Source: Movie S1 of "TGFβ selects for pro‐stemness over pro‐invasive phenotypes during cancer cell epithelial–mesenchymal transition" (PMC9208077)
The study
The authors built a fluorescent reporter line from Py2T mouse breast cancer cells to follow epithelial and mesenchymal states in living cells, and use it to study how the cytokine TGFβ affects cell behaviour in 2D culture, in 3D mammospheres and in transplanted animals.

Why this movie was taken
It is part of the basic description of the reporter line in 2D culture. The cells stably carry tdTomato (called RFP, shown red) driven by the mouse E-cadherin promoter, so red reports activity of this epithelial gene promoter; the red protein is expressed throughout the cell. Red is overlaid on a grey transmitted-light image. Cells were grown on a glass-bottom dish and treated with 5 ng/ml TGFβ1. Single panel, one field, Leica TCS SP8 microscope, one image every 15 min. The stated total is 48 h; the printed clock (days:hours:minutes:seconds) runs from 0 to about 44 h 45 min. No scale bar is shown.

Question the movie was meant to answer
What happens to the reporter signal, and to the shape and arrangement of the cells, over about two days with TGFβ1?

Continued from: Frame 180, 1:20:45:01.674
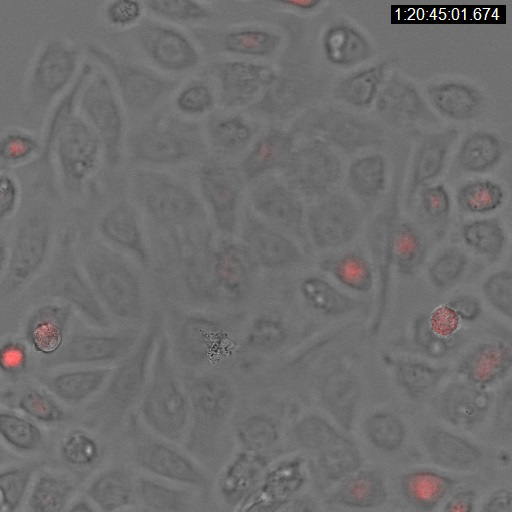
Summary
Py2T cells begin as a compact epithelial island in which tdTomato reports an active or recently active E-cadherin promoter. TGFβ1 is known from other epithelia to induce repressors of this promoter and to remodel junctions and actin. The stable reporter should therefore fade late, as growth dilutes it. Over the first 11 h the colony flattens, divides and grows to about two and a half times its area but stays together. By 17:15 it is nearly four times its starting area, with tapered edge cells; by 23:00 gaps separate many cells, and by 27:00 they reach the interior. At 32:30, and still at 44:45, spindle-shaped cells and gaps coexist with touching neighbours, so conversion remains partial and elongation is often reversible. Division continues throughout, and some cells die. Visible tdTomato falls in most cells, but flattening hides reporter from the optical section and rounding reveals it within minutes. Round cells compare more fairly: they already differ at 10:00–10:30, some are almost reporter-free by 36:15–37:15 and divide into empty daughters, yet intense ones still divide at 40:00.

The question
The movie answers partly. Shape and arrangement change clearly: the island at 0:00 loosens by 17:15 and becomes scattered, tapered cells with residual contacts by 32:30–44:45. This matches earlier work, in which TGFβ1 scattered Py2T cells within a day while E-cadherin protein fell over seven [PMC3492491]. The reporter changes from mostly intense to weak in most spread cells, with bright exceptions. The early fading by 05:45 is too fast for promoter shutdown and probably reflects height or focus, and the fall between 40:00 and 41:00 follows the end of a bout of divisions. Nearly negative round cells at 36:15–37:15 give the best evidence for true loss, which fits uneven promoter silencing plus dilution. However, faint cells within the colony by 02:00 mean that some low expression probably predates treatment effects. Without an untreated control or whole-cell intensity, neither the size of the loss nor its dependence on TGFβ1 is established. The recording stops near 44:45, short of the stated 48 h.

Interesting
Reporter content seems to follow lineage. Bright cells usually give two bright daughters and dim or empty cells two alike (10:15, 26:15–27:00, 36:30, 39:45–40:15). A faint, grainy cell seen beside intense neighbours from about 02:30 probably rounded, still dim, at 10:00 and divided. Some differences may therefore predate TGFβ1, with silencing added later in other families. I am moderately sure of the pattern but not its cause. Volumetric lineage tracking from before treatment, with a short-lived reporter, would separate these.

Cells divide while scattering, including a late mitosis at 44:15–44:30. This is expected here: earlier work found no significant TGFβ1-induced arrest or apoptosis in Py2T cells despite intact Smad signalling [PMC3492491]. Continued division also matters for the reporter, because growth between divisions dilutes it. Dividing cells range from empty to intense, so cycling does not require reporter loss. Cell-cycle and promoter reporters followed together, with and without TGFβ1 or a receptor inhibitor, would test whether silencing and division are linked.

One mitosis formed three bodies at 27:45, seemed to merge by 28:15 and left two unequal adjoining bodies by 28:45–29:00. Mesenchymal conversion has been linked to chromosomal instability in tumours [PMC12042499], but one event could be a chance error or overlap, so confidence is low. Labelled chromatin and centrosomes would give error rates in treated and control cells.

